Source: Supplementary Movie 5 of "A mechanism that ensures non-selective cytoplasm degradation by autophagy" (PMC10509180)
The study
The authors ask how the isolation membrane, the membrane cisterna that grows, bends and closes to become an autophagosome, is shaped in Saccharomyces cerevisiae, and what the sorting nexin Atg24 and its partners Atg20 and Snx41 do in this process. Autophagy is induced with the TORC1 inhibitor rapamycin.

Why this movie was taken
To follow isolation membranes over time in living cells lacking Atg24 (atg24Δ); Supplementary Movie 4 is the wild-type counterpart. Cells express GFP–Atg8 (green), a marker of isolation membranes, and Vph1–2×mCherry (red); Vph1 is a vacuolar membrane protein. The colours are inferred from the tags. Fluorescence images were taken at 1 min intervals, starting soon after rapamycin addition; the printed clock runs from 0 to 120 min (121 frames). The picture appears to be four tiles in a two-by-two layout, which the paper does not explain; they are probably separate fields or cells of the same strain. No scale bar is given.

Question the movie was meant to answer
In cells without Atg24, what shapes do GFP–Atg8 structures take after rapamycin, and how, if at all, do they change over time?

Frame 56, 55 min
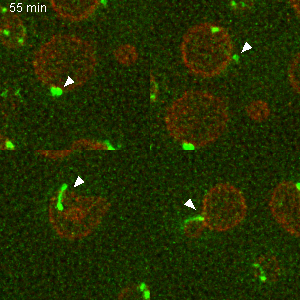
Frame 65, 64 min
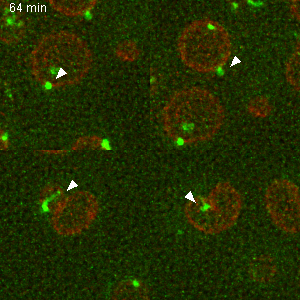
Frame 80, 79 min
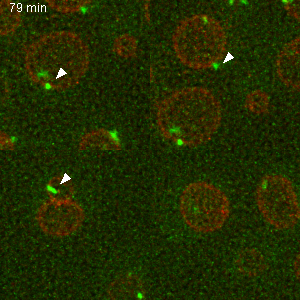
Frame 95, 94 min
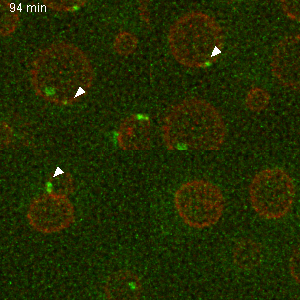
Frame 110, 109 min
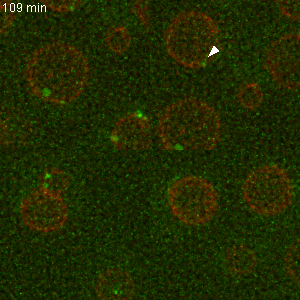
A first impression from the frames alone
One structure appears to resolve into a shrinking rim focus and a persistent disc: possible late completion followed by delayed fusion. Seen: from about 58-61 min a compact rim focus and a broader patch lie side by side. The focus then moves away along the rim and nearly vanishes by 94-96 min, while the patch becomes rounder with a hint of a hollow centre at 94 min. It stays in much the same place and only slowly dims to 109 min. It does not roam as a free lumenal body would. Inference: the focus may be the residual assembly site and the patch a rounded, closed or nearly closed autophagosome docked on the vacuole but slow to fuse or to lose Atg8. A face-on sheet is the main alternative, and the hollow is at the resolution limit.

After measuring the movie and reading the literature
Autophagy membrane splits; one half stays parked
In one yeast cell lacking Atg24, a bright autophagy structure on the vacuole splits into a spot that mostly fades and a rounded patch that stays nearly still for almost an hour, but the movie cannot show whether that patch sits on the vacuole or inside it.

What cannot be settled comes first: whether the patch is a closed autophagosome, outside or inside the vacuole, needs depth data and markers that this movie lacks, and the event is seen in one cell.

Yeast autophagosomes form beside the vacuole, lose Atg8 from their outer face and fuse, releasing an autophagic body (established knowledge). The first reader saw one structure become a fading rim spot plus a lasting disc, and suggested late closure and slow fusion.

The split is real. Between 59 and 62 min green signal inside the vacuole outline rises to about four times its level a few minutes earlier, while the rim loses a third to a half; a bridge is visible at frame 60. Saturation makes the amounts approximate, and a faint inner spot beforehand means that not all of the patch need come from the rim.

The products then differ. The patch hardly dims for 25 min while the neighbouring focus halves about every nine, so plain bleaching does not explain the focus. The patch persists to the end.

Three details need correcting. The focus's walk along the rim is partly the whole cell moving at 82-83 min, and the gap is stable afterwards. The focus is still measurable after 110 min. No frame of 60 shows a hollow centre.

Table S1 changes the interpretation: both movie strains lack Pep4, so autophagic bodies survive in the vacuole and a lasting green object need not be unfused. I compared it with objects inside other vacuoles. The patch holds one place for 53-60 min, against at most 15 in three wild-type vacuoles. Against my reading, one other atg24Δ object also stays in one region for 20 min, most of its visible life. Bodies in this mutant may simply roam less; Movie 2 could not test that.

I therefore favour an attached, unfused or incompletely fused body only narrowly (45%) over a delivered body stuck inside (35%). A face-on unclosed sheet is 15%, an unrelated structure 5%.

The paper reports contraction of tubules to puncta; its arrowheads follow the rim spot, and the passages read and figures opened do not mention the patch. A fusion role for Snx4, which is Atg24, is already cited in PMC7375690. If docking is right, this is a new case of a known kind. The decisive test is a z-stack with an assembly-site marker and a lumenal dye, comparing PEP4, pep4Δ and ypt7Δ.

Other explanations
1. Autophagic body delivered into the vacuole and stuck or slow there (about 35%). For: pep4Δ; abrupt appearance inside the outline; early mobility; autophagic bodies fill atg24Δ pep4Δ vacuoles; the second atg24Δ object also stays put. Against: bodies in 3 WT vacuoles do not park this long.
2. Face-on sheet or unclosed part of the tubule on the vacuole's upper or lower face (about 15%). For: irregular shape and apparent bridges, frames 69-83. Against: later compact and near-round (axis widths about 2.4 x 2.7 px).
3. Independent second structure rotating into view (about 5%). For: the faint inner spot in frames 57-59. Against: rim loss is similar to the inside gain.
Noise, tile duplication and plain bleaching are excluded for the main observation: 14-30x SD, and adjacent objects decay differently. Whether the focus is the assembly site or part of the contracted tubule cannot be told without Atg17/Atg13.

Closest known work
Nearest opened paper: PMC10509180 (source), tubule-to-punctum contraction in the same movie. Left as new: one split into two Atg8 pools with different lifetimes, in one cell.
PMC7375690 (opened): cites Ma et al. 2018 (not opened) for an indirect role of yeast Snx4(Atg24)-Snx42(Atg20) in autophagosome-vacuole fusion. It makes slow fusion in atg24Δ already plausible; it is not a time course of one structure.
PMC11508585 (opened): review; phagophores cluster on vacuoles in vps21/ESCRT mutants. Different genotype.
PMC10453639 (opened): Atg8-positive autophagic bodies accumulate in pep4Δ vacuoles; supports rival 1.
PMC5509253 (opened): Atg4 delipidation; no matching event in the passages read.
PMC11279164 (opened): my keywords found no match.
PMC10607680 (abstract only): phagophores accumulate on vacuole membranes in vps21Δ and ESCRT mutants.

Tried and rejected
First tracker swapped focus and patch after frame 92; replaced. Frame 84 focus intensity is low because the arrow was masked. Hollow centre rejected. Projection versus single plane from red interior level: inconclusive. Tile-wide registration at frames 83-84 mixed several cells; cell track used. Top-right tile rejected as replicate. The brightest-blob dwell test can switch between bodies and overstate roaming, so it was repeated with a fixed-spot test, which raised the WT maximum from 8 to 15 and the bottom-right atg24Δ cell from 6 to 20. The top-right upper vacuole's 25-frame run sits at the rim (4,-24) and was not counted as interior; the bottom-left vacuole had a blob in 1 of 47 frames. Movie 2 body motion: static signal and fading dominate, so it neither shows nor excludes slower bodies in atg24Δ.

